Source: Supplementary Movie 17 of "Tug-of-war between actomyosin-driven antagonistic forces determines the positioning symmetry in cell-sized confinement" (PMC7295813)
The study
The authors enclose metaphase Xenopus laevis egg extract in water-in-oil droplets lined with a phospholipid monolayer and flattened between PDMS-coated glass. They ask how actomyosin in the bulk and at the boundary affects where material sits inside the droplet. Nocodazole blocks microtubule assembly.

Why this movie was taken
It belongs to a set in which proteins that change actin crosslinking or filament length are added. Here it is 30 nM constitutively active mDia2, a formin that nucleates long unbranched actin filaments. One droplet is shown in two views: left, fluorescence in yellow, taken to be TMR-LifeAct, which labels actin filaments but not monomers; right, bright field. The printed clock runs from 0:00 to 3:00 (min:s), about 3 s per frame, at 20 °C. Extract is kept on ice and warmed to start actin polymerization; what 0:00 marks is not stated for this movie. The scale bar length and chamber height are also not stated (many companion movies use 100 µm bars).

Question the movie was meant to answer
With mDia2 added, how do the actin filaments and the visible droplet contents behave over time, and where in the droplet?

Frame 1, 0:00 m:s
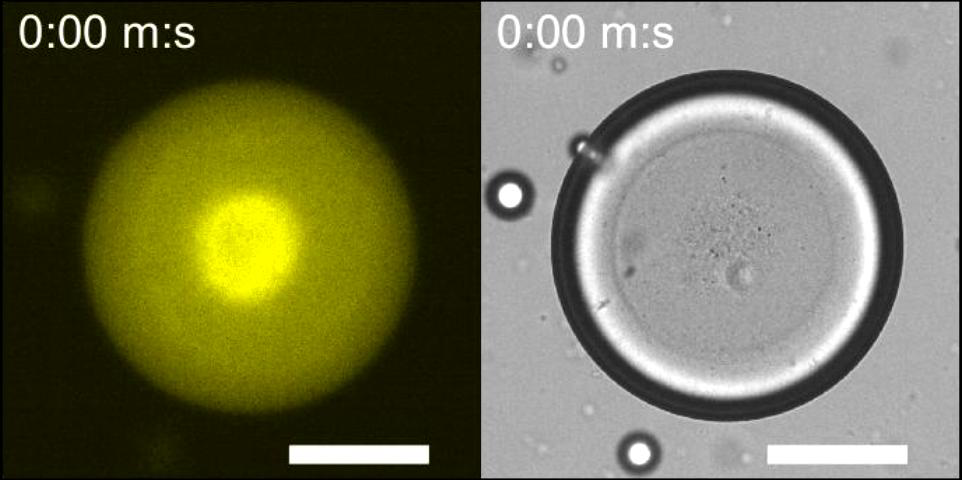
The droplet is a cell-sized compartment of metaphase egg cytoplasm. It contains actin, myosin II, crosslinkers, turnover factors and organelles, but has no cell cortex beyond what can assemble on its lipid monolayer. In such extracts, filaments form throughout the bulk, myosin pulls them together, and the network contracts inward, dragging organelles and vesicles with it. Filament disassembly returns monomers to the periphery for new assembly, so contraction can persist. Attachment of the network to the boundary can oppose this centring. Active mDia2 should add long, unbranched filaments, which could connect the network over longer distances; the movie tests how that changes flow and positioning.

Contraction has probably already gathered material here: LifeAct marks a dense, nearly centred actin-rich mass about a third of the droplet's width, and dark granules, probably organelles and aggregates, cluster in the same region beside a rounded, vesicle-like body. Dimmer LifeAct signal fills the surrounding cytoplasm, from sparse filaments, unbound probe or both. It fades toward the rim without a bright cortical shell, although the thinner curved edge could contribute to that fading. One frame cannot show whether the mass is static or fed by continuing inward flow.

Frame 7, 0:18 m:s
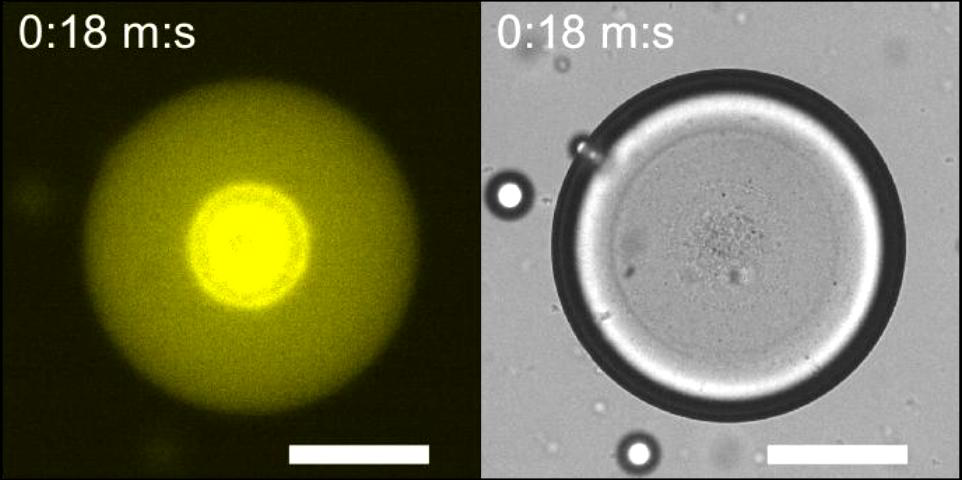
Actomyosin is contracting inward as a discrete, nearly concentric shell rather than only as a smooth stream, which answers the earlier question of whether the central mass is still being fed. A faint LifeAct ring becomes visible at 0:03, roughly 60% of the way from centre to rim, then shrinks and brightens until by 0:18 it nearly abuts the core. Between 0:00 and 0:03 LifeAct has already dropped by 3–4% farther out, at about 80% of the radius, so the wave started nearer the boundary. Its trailing edge crosses from 70% to 50% of the radius in about 7 s, then slows, as expected if contraction speed falls with radius or the compacted network resists compression.

Myosin is probably pulling together a connected network whose outer edge sweeps up filaments, with long mDia2-nucleated filaments perhaps helping it contract as one unit. A polymerization front could also travel inward, but dark granules between core and rim move inward as the ring passes and nearly stop once it has gone by, favouring material transport. The rounded body beside the granules shrinks meanwhile; whether it drains, is squeezed or leaves focus is unclear.

No bright actin shell remains at the rim. One ring cannot show whether these contractions repeat.

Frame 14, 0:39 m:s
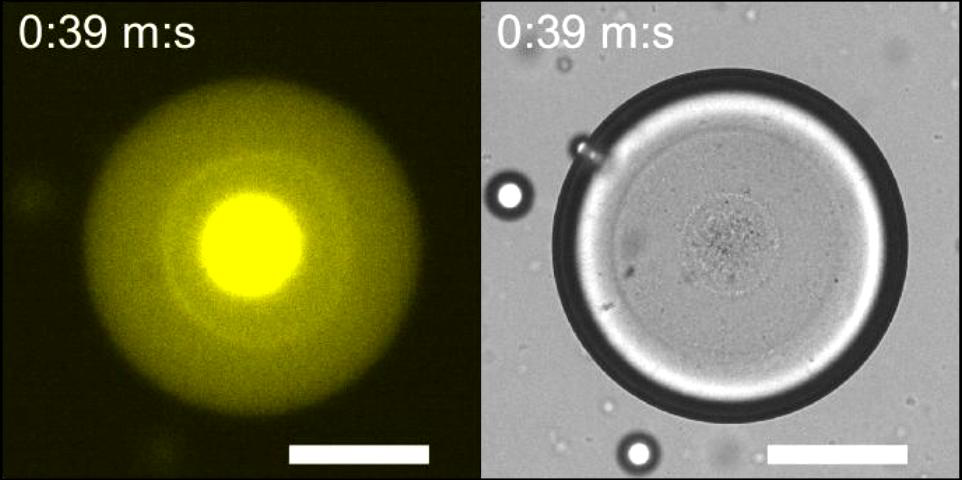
The actomyosin network repeats its contraction, and this wave can be followed from close to the boundary. LifeAct in the outermost cytoplasm creeps up until about 0:27, then falls first near 90% of the radius at 0:30; the edge passes 70% at about 0:37, and by 0:39 a second LifeAct ring lies a little over halfway from centre to rim. The ring is up to about twice as strong on one side and arrives there roughly 3 s earlier, so the new network is probably not equally dense or connected all around. The first wave crossed the same radii about 34 s before, though one interval cannot establish a period.

The first shell merges with the core by about 0:24. The core then keeps shrinking slowly, while the granules become enclosed by a sharper round boundary and the rounded body dwindles to a small dark spot. Myosin is probably still compacting the core, with disassembly releasing monomers; saturated LifeAct signal hides its true actin content.

The peripheral LifeAct recovery before departure fits filaments reassembling there, with mDia2 perhaps nucleating new ones, until they connect well enough for myosin to pull inward. In such droplets, waves are known to start near the boundary, with local polymerization followed by myosin accumulation (PMC13639344).

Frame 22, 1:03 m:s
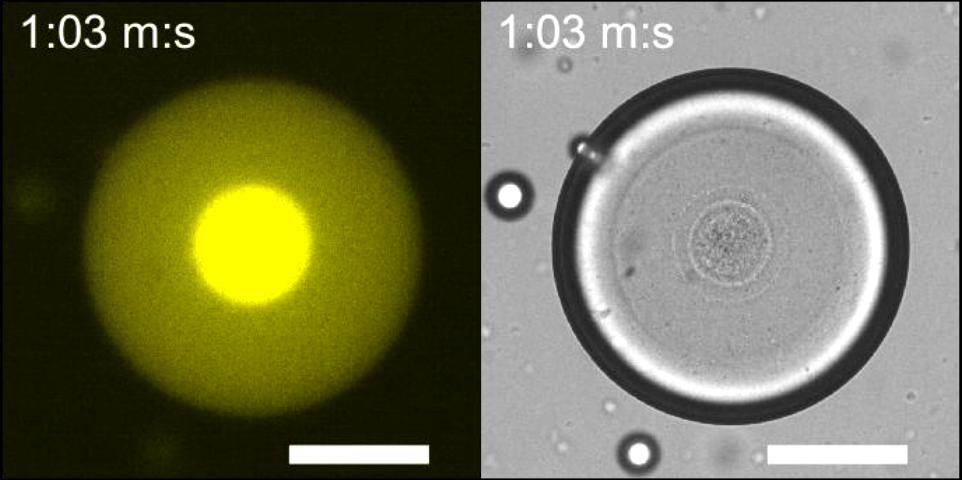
The second contraction wave completes and adds a fresh layer of actomyosin to the core. The shell moves quickly until it is about halfway in, at 0:44, then takes about as long again to cover the next tenth of the radius, creeping inward as its LifeAct signal brightens. By about 1:00 LifeAct no longer separates it from the core, leaving a bright mass about a tenth wider than the core at 0:39. The zone between shell and core brightens throughout, so the ring is probably the leading outer edge of a whole network layer being compressed. Its slowing fits growing resistance from packed filaments and less network left to shorten.

Bright field shows that the old core persists inside: its granule-rich boundary tightens further, while a fainter outer boundary appears near the new LifeAct edge. Successive contractions thus seem to build nested layers rather than mix immediately, with the outer one poorer in granules, probably because earlier waves already cleared them.

No third ring is visible yet. LifeAct in the outer cytoplasm regains about 1% between 0:48 and 1:03, which fits filaments reassembling and reconnecting there, although the probe also has an unbound pool.

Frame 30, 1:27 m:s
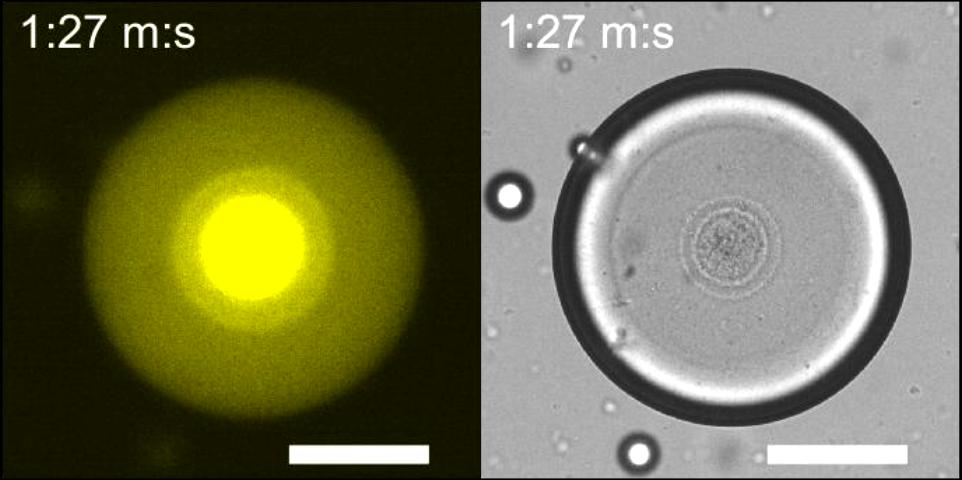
The actomyosin network contracts a third time, again starting near the boundary and a little later than before. LifeAct near the rim keeps recovering until about 1:05, then falls near 90% of the radius at about 1:10, probably because the rebuilt peripheral network has become connected enough for myosin to pull it inward. The edge becomes visible as a faint ring around 1:15–1:18 and crosses 70% of the radius at about 1:17. The second wave crossed there at 0:37 and the first at 0:03, so the interval has grown from about 34 to 40 s; contractions repeat, but the rhythm is already slowing.

This wave also travels somewhat more slowly, taking about 10 s from 70% to 50% of the radius against 7 s earlier. By 1:27 the edge is nearly complete around the core, and LifeAct has brightened throughout the zone inside it. This supports the view that each ring is the outer edge of a whole contracting layer.

Meanwhile the older material keeps compacting: before the new layer joins it, the core loses about 6% of its width, and both nested boundaries in bright field tighten. Dark granules in the mid-cytoplasm move inward with the wave, but one larger dark particle on its path stays put, so it is probably stuck to the chamber surface or not caught in the network.

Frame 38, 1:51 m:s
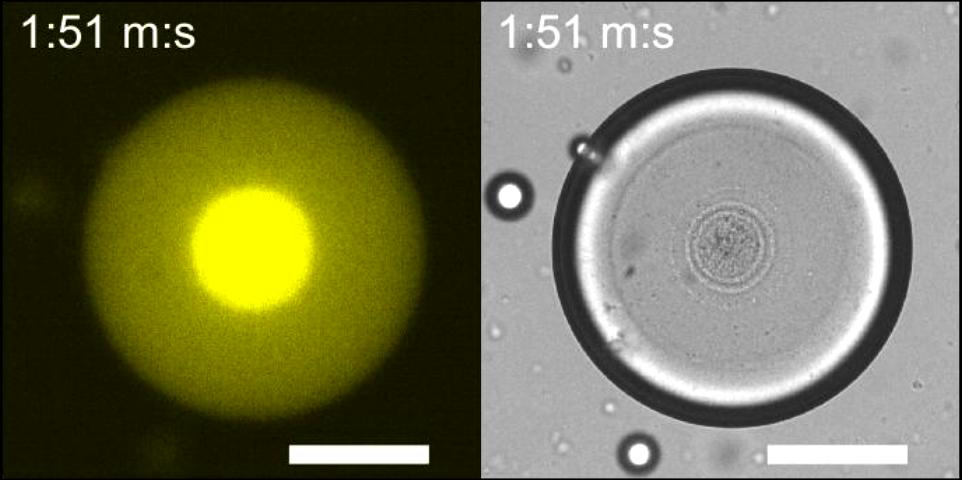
The third contraction finishes as the new actomyosin layer packs around the core, repeating the earlier cycle. The layer's LifeAct edge keeps decelerating as it moves inward, losing about a quarter of its diameter by 1:51. Packed filaments probably resist myosin more strongly, and cytosol must be squeezed out through ever smaller pores. Consistent with such a return flow, several dark granules partway to the rim drift slowly outward after the wave has passed.

LifeAct no longer resolves layer from core by about 1:42, but this partly reflects display saturation. Bright field still shows the granule-rich centre and the boundary around it tightening, and a third, fainter boundary now draws in outside them near the new LifeAct edge, so each wave seems to leave its own layer. The bright mass ends about a tenth wider than the saturated core at 1:27, probably because fresh filaments arrive faster than compaction and disassembly can offset.

No actin shell forms at the rim, and the mass stays centred. The outer cytoplasm looks even and slightly brighter than just after the wave, with no clear fourth ring yet. The previous interval predicts a new wave leaving the periphery about now, so its timing will test whether the rhythm keeps slowing.

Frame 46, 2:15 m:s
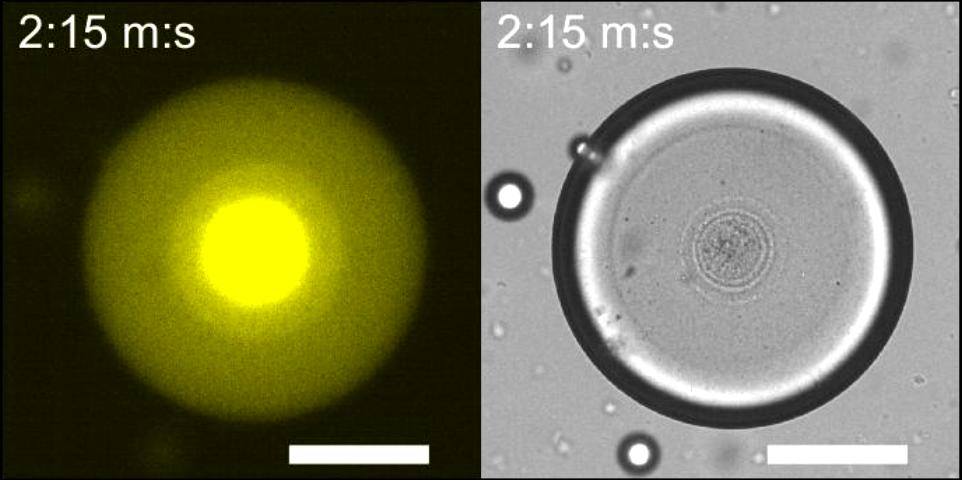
The actomyosin network launches a fourth contraction, again from the periphery, and the rhythm continues to slow. LifeAct starts falling near 90% of the radius at about 1:55, roughly 45 s after the third wave left there, and the edge crosses 70% at about 2:03, 46 s after its predecessor; the earlier intervals at that radius were about 34 and 40 s. By 2:12 a broad, weak ring surrounds the core a little over halfway from centre to rim.

This wave is also weaker and slower: LifeAct dips less as it passes than in the earlier waves, and the edge takes about 10 s from 70% to 55% of the radius, against 4–7 s before. Less network may be gathered each time, or myosin may pull it less effectively. Actin, myosin or crosslinkers held in the growing core could cause this, as could falling ATP; the movie cannot separate these causes. Mean LifeAct in the outer cytoplasm has hardly changed from one cycle to the next, which gives no sign of a large loss of peripheral actin, although unbound probe could hide one.

Until the new layer arrives the older material keeps compacting, with the core losing about 6% of its width and its bright-field boundary tightening around the granules. By 2:15 the layer behind the edge is brightening around a still-centred core, and granules move inward again.

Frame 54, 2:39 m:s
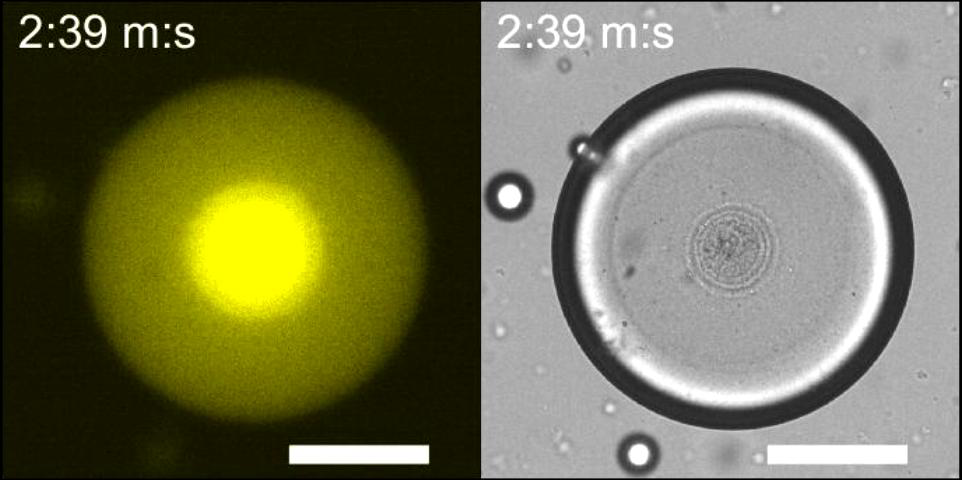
The fourth actomyosin layer contracts onto the core and has almost joined it by 2:39, so the late, weak wave still runs to completion. Its LifeAct edge loses about a quarter of its diameter, slowing from soon after 2:15, while the layer brightens until only a thin, dimmer rim separates it from the saturated core. Compacted filaments and slow squeezing-out of cytosol probably resist myosin again.

The inward journey itself has lengthened. From 70% to 40% of the radius, where the edge lies close to the core, this wave takes about 37 s, against roughly 13, 16 and 24 s for the first three. The slowing therefore affects contraction as well as the wait between waves. Reduced myosin activity, a sparser or less connected layer, and greater resistance from the accumulated core would each slow the edge, and the movie does not separate them; a delay in filament rebuilding alone does not explain it.

Bright field shows the outermost boundary drawing in around the older ones, while the granule-rich centre changes little: new material is again packed outside the old. The mass stays centred, with no actin shell at the rim and no clear fifth layer yet.

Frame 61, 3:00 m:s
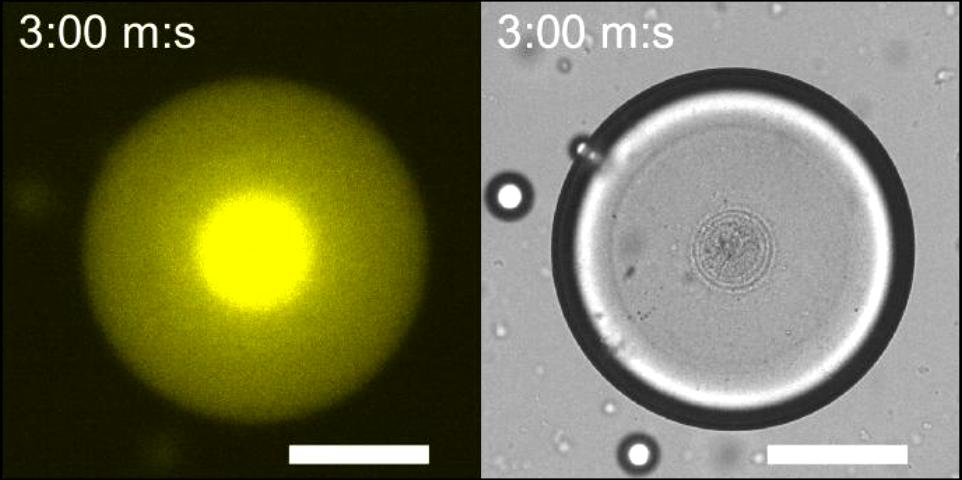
The fourth actomyosin layer finishes joining the core, and a fifth contraction is under way as the movie ends. LifeAct loses the dim rim between layer and core by about 2:48. The merged mass then tightens only slightly, its edge ending about 5% narrower than at 2:39, while the outer bright-field boundary tightens around a largely unchanged granule-rich centre.

From about 2:52, LifeAct falls slightly in the outer cytoplasm, first near 80% of the radius and then at 70% by about 2:56, on all sides of the droplet, while the zone inside brightens. This is the faint edge of a new layer, weaker than any before it. It comes about 53 s after the fourth at the same radius, continuing the steady lengthening from 34 through 40 and 46 s, so the rhythm is slowing rather than stopping. A few dark granules partway to the rim also move inward, as in earlier waves.

Over three minutes, this mDia2-treated droplet keeps its contents centred through repeated contractions that start near the periphery, with no visible actin shell at the boundary. An untreated droplet in the same study (Supplementary Movie 1) also gathers its contents centrally and sends in waves every 42–45 s, so neither pulsing nor centring requires added mDia2.

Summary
The droplet holds egg cytoplasm whose actin filaments assemble throughout the bulk. Myosin probably pulls them together once they are connected, with disassembly recycling monomers for the next round. At 0:00 an actin-rich mass already sits near the centre with dark granules. The network then contracts in pulses that start near the boundary. LifeAct falls first at about 90% of the radius near 0:30, 1:10 and 1:55; the first wave has already left the periphery by 0:03. Each edge then shrinks, slows and joins the core. Edges cross 70% of the radius at about 0:03, 0:37, 1:17, 2:03 and 2:56, so intervals lengthen steadily: 34, 40, 46 and 53 s. Travel from 70% to 40% of the radius also lengthens, about 13, 16, 24 and 37 s for the first four waves, and the later waves are fainter. Each edge bounds a contracting layer, and granules move inward as it passes, then pause or drift back out. Bright field shows granules gathered by 0:39 and then enclosed by nested boundaries that tighten through 3:00. The mass stays centred, and no bright actin shell forms at the rim.

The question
Actin filaments contract in repeated, nearly concentric waves that run from the periphery to the core, and the visible contents gather and stay at the droplet centre. The ring at 0:39, the layer at 1:27 and the late layer at 2:15 show the pulsing; bright field at 0:00, 0:39 and 3:00 shows granules compacting centrally. For this droplet, over three minutes, the movie answers the descriptive question clearly. It answers only partly what mDia2 does. The study's untreated droplet (Supplementary Movie 1) also pulses, every 42–45 s, centres its contents and shows nested boundaries, so mDia2 is not needed for these and does not abolish them. If the bar is 100 µm, this droplet is about 235 µm wide, and the study's fit for untreated droplets predicts a period near 40 s, within the range seen here. One droplet, without a dose series or replicate, cannot assign the slowing to mDia2. LifeAct saturation hides actin content in the core, and the curved rim could hide a thin cortex.

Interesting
First, bright field shows nested boundaries around the granules, probably successive contracted layers that mix little. I am confident of the boundaries, moderately of their origin. Photobleaching or photoactivating one layer and following it would test this.

Second, waves come later, travel more slowly and grow fainter together, while the untreated droplet keeps a nearly steady interval and wave strength. Confidence is high for the slowing in this droplet, low for its cause: weaker myosin, a less connected network, resistance from the core and material trapped there all remain possible, and the droplets are not matched in size or age. Longer recordings with added actin monomer or ATP regeneration could separate depletion from falling energy; mDia2 titration with size-matched controls would test nucleation.

Third, the droplet widens by about 3%, mostly toward one side, and the core shifts with the droplet's centre, while a dark particle stays fixed. The core may be actively recentring as the boundary moves, although passive flow could carry it. The untreated droplet widens by nearly as much, so spreading probably reflects the chamber rather than mDia2. Confidence in active recentring is low. Tracking both centres after displacing the core, with and without myosin inhibition, would distinguish these.

